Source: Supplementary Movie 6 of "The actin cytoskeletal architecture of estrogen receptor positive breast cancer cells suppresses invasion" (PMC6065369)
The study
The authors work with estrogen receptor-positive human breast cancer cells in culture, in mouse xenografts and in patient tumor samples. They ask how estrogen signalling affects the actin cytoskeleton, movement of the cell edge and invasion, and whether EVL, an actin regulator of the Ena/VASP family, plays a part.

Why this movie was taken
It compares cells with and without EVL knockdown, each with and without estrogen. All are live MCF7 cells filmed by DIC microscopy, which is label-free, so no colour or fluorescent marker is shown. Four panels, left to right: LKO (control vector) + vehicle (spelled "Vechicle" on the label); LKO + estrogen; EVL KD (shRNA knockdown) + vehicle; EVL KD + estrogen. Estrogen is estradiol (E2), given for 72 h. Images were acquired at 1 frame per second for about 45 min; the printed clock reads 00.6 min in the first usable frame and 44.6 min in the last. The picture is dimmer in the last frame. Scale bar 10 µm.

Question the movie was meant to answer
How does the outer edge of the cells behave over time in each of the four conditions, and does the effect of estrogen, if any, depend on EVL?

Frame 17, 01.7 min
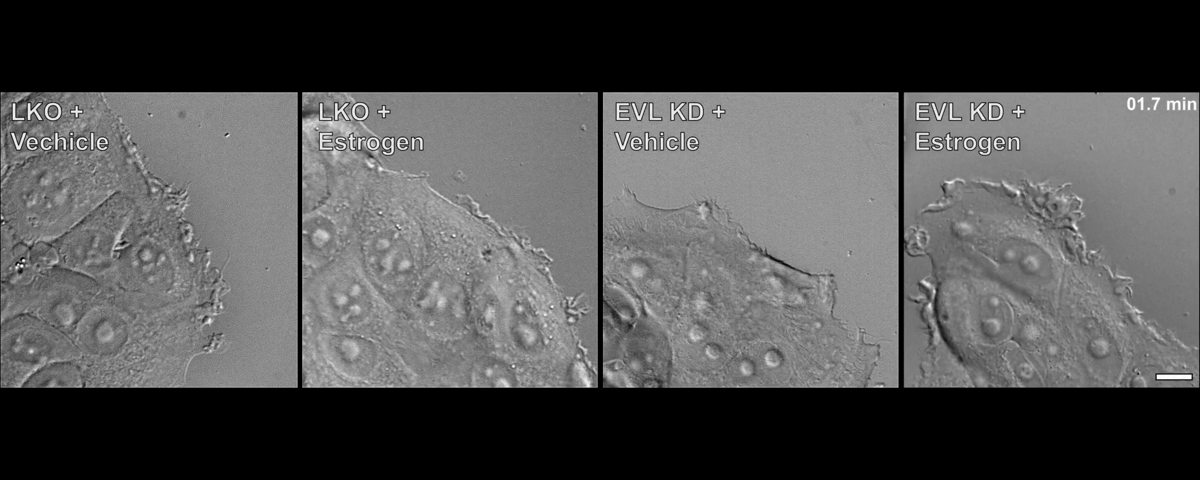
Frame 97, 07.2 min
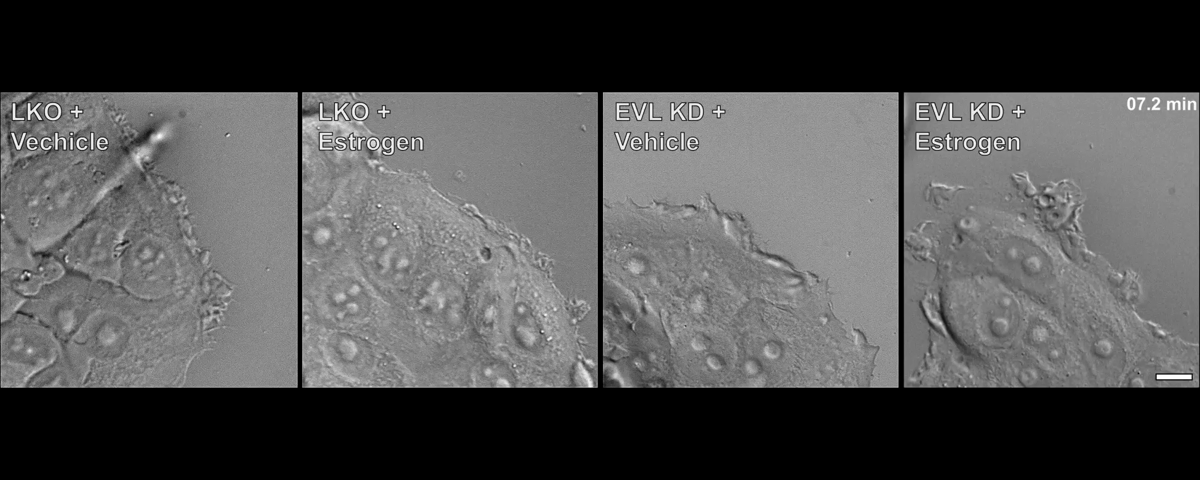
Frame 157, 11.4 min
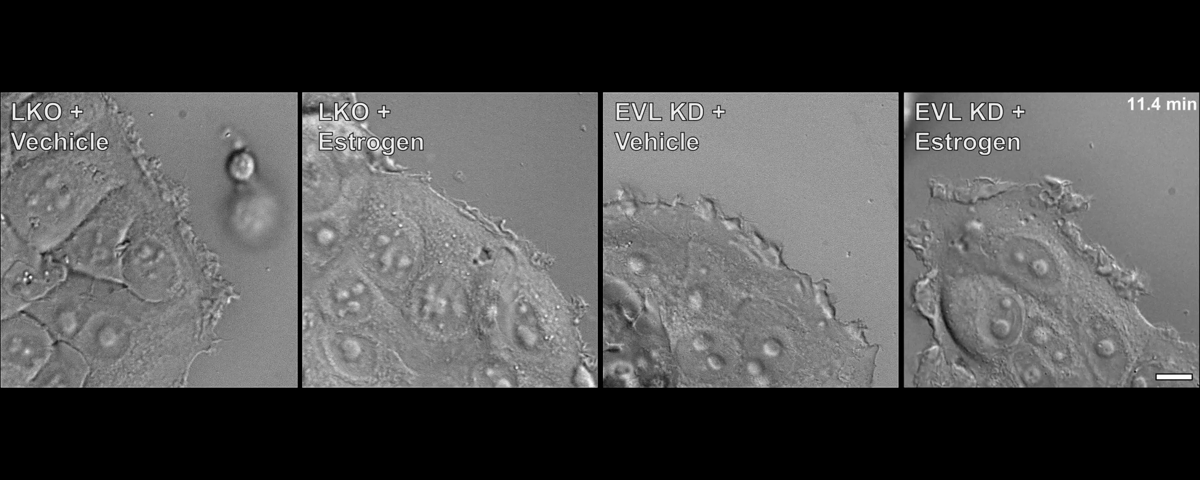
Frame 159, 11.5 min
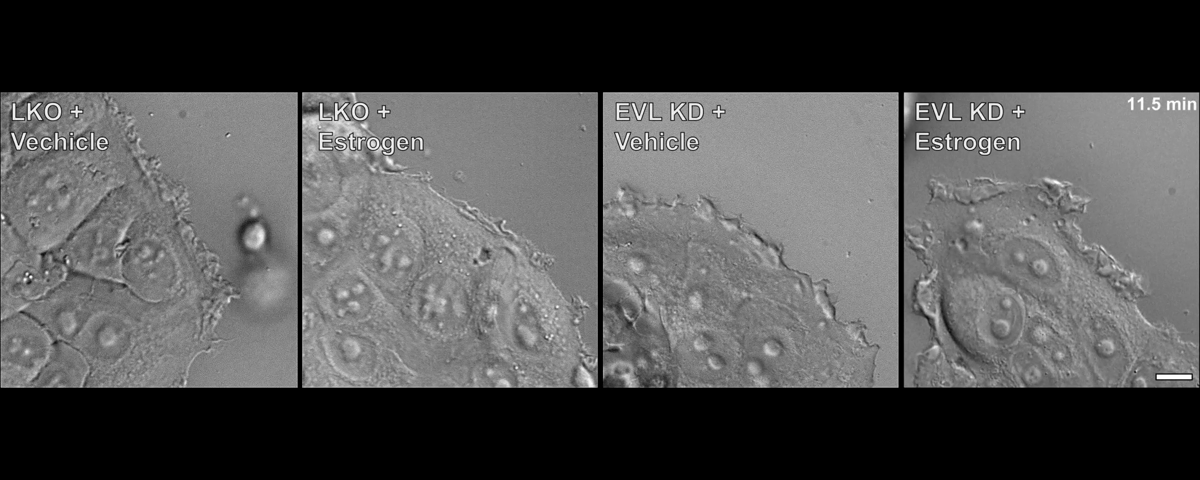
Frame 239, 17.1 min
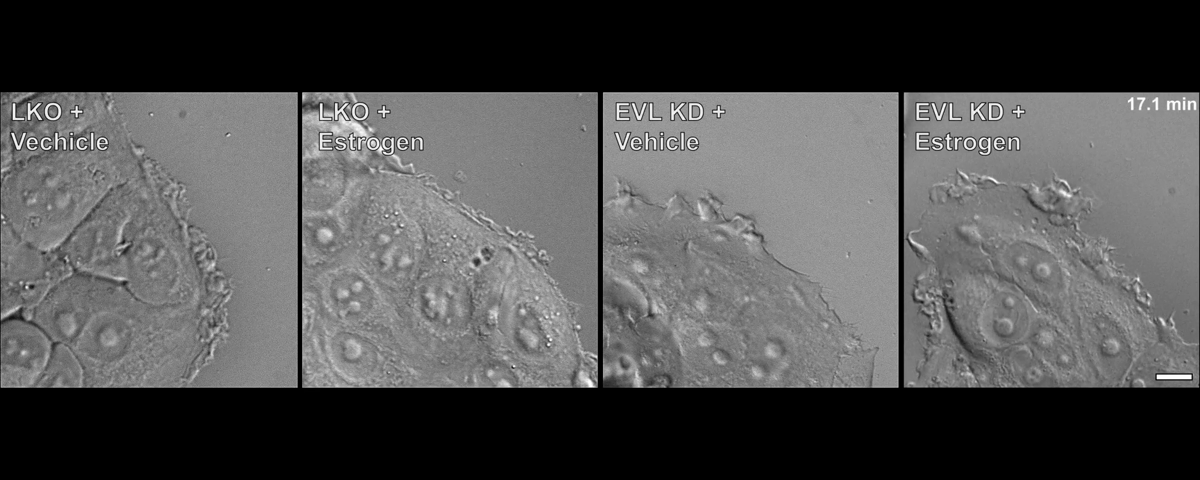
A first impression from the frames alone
Tip folds repeatedly join into a band and split again at irregular intervals. Seen: near-continuous upturned bands form at about 2, 11, 14.5, 20, 30.5, 35.5 and 44.3 min and break into separate ruffles between, with little net advance. The gaps run from about 3.5 to 10.5 min, so this is recurrent but not clock-like. Inference: an excitable actin system with a variable recovery time fits better than a fixed-period oscillator; a rim that lifts whenever adhesion fails would look similar.

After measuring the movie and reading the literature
Cell-edge ruffles sometimes merge and part irregularly
At the edge of one breast cancer cell island, upturned membrane folds repeatedly lift, sometimes link into a longer band, and are swept back, with no fixed period found and without the edge moving forward.

The tests that would name a mechanism, with actin, Rac or adhesion markers and inhibition, cannot be run on these label-free movies, and the one test for sideways travel that could be run found no excess. The reading below is therefore about pattern, in one island.

The tip of the EVL-knockdown, estrogen-treated island carries upturned folds through most of the movie. I unwrapped its rim into a distance-by-time map; brightness is steady between the fades and no frames repeat there.

The observation is partly confirmed. Five of the seven listed bands are clear. The 11-minute band peaks earlier and covers about half the tip, and the 44-minute one joins only the right half in faded frames. Coverage falls below its median in four of five gaps; from 12 to 24 minutes the rim is mostly busy. The edge stays within about 1.5 um for 40 minutes, less surely after 38.

'Irregular' is less firm than it looks. No period is significant and local intervals match a phase-randomised null, but the spread of band gaps runs from CV 0.52 down to 0.22 as threshold and region change.

Are the folds linked? Correlation along the rim halves in about 3 um and is gone by 10-12 um. Coverage fluctuates more than when rim blocks are shifted in time, while long unbroken runs on the flat tip exceed chance only against the smallest blocks. Linkage is real at short range, and modest beyond.

The most wave-like stretch is 29.5-36 minutes: a fold starts mid-rim and spreads both ways at 7-8 um/min, the centre clears, and folds approach from both sides about 5.5 minutes later. This is one episode. Of 11 hand-placed ridge fits, 7 exceed 30 um/min, including both arms of that return, and the travel test is no higher in this window than before it. That test is blind to fast waves, so an excitable edge is neither supported nor excluded.

The simplest account is ordinary peripheral ruffling: folds lift at a fixed rim and are swept back about 6 um in 2 minutes. Recurrent ruffling is seen in all three other movies opened, and zig-zag folds in one, in cells without knockdown, though joining and timing were not measured there.

Supplementary Fig. 4c-e plots this movie's kymograph, ruffle number and speed along one line per panel. Backward-folding recurrent ruffles are textbook, and travelling edge waves are known in keratocytes. What is left is a rim description of one island. A rim map of many islands at the original 1-second sampling, with markers, would settle the wave question.

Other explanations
(a) Excitable edge with sideways spread and recovery, about 15%, and compatible with ruffling as the visible form. For: 1 episode; at 29.5 min a fold starts mid-rim and its ridge spreads 18 um left at about 7 um/min (r 0.98) and 16 um right at about 8 um/min (r 0.86); folds approach from both sides at 35.1-35.5 min by eye. Against: of 11 ridge fits in hand-picked windows, 4 had net speeds of 7-18 um/min (A, B, E, J; r 0.76-0.98) and 7 exceeded 30 um/min, including both arms of the 35 min return (r 0.63, 0.68) and one that ran opposite to the direction drawn (H, r -0.85). The lateral-travel test gave 1.08 vs 1.07 surrogate, and only 1.07 in the 28.5-37 min window itself, no higher than 1.08 earlier. Planted waves scored 1.73 at 4 um/min, 1.19 at 7, 1.05 at 12, so it could have shown many 7 um/min waves but not fast ones. Site intervals fit the phase-randomised null. (b) Mechanical lifting on adhesion failure: a possible cause of the ruffling rather than a separate pattern; no adhesion marker, cannot be told from (a). (c) Fixed-period oscillator, about 5%: no significant period, but gap CV falls to 0.22 with the corner included and 45 min is short. (d) Focus, fade or splice artefact, about 1%: none found between the fades. (e) Peculiar to EVL loss, about 5%: one island per condition, and zig-zag folds are seen in 1 panel without knockdown.

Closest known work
Nearest: PMC11507850 (opened at passages), ruffle review: linear ruffles form at the edge, fold backward toward the cell centre, keep forming and disassembling, and are linked to inefficient adhesion. Same behaviour; no along-edge map. Left as new: only the along-rim description of one island; no new behaviour shown. PMC3086868 (opened at passages): keratocytes on high adhesion show travelling waves of protrusion, 100-400 s periods; differs in being edge advance in a crawling cell, not folds on a fixed rim. PMC7239657 (opened at passages): Ena/VASP loss alters lamellipodia; cites excess Ena/VASP as prone to lifting during ruffling. PMC6413885 (opening only): cortical waves and excitable networks organise protrusions. PMC3080874 (opening only): propagating membrane waves and dorsal ruffles.

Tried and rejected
Shear-stack test for sideways travel, 11 panels: 0 of 11 above the highest surrogate (RM vehicle ties at 1.11); planted waves show it cannot see 12 um/min or faster. First edge tracker returned a constant row (62), discarded; replaced by a 3.3-min temporal-SD edge. Ridge-fit speeds over 30 um/min (7 of 11) are not used as speeds; one has r -0.85, the rest 0.68 or lower. Coverage peak times and gap CV (0.22-0.52) depend on threshold and region, so no band waiting-time distribution is claimed. Recovery time: the autocorrelation dips only to about -0.17 at 2.5-3.5 min after detrending that can itself make a dip. Actin, Rac, Arp2/3 or adhesion tests cannot be run here.

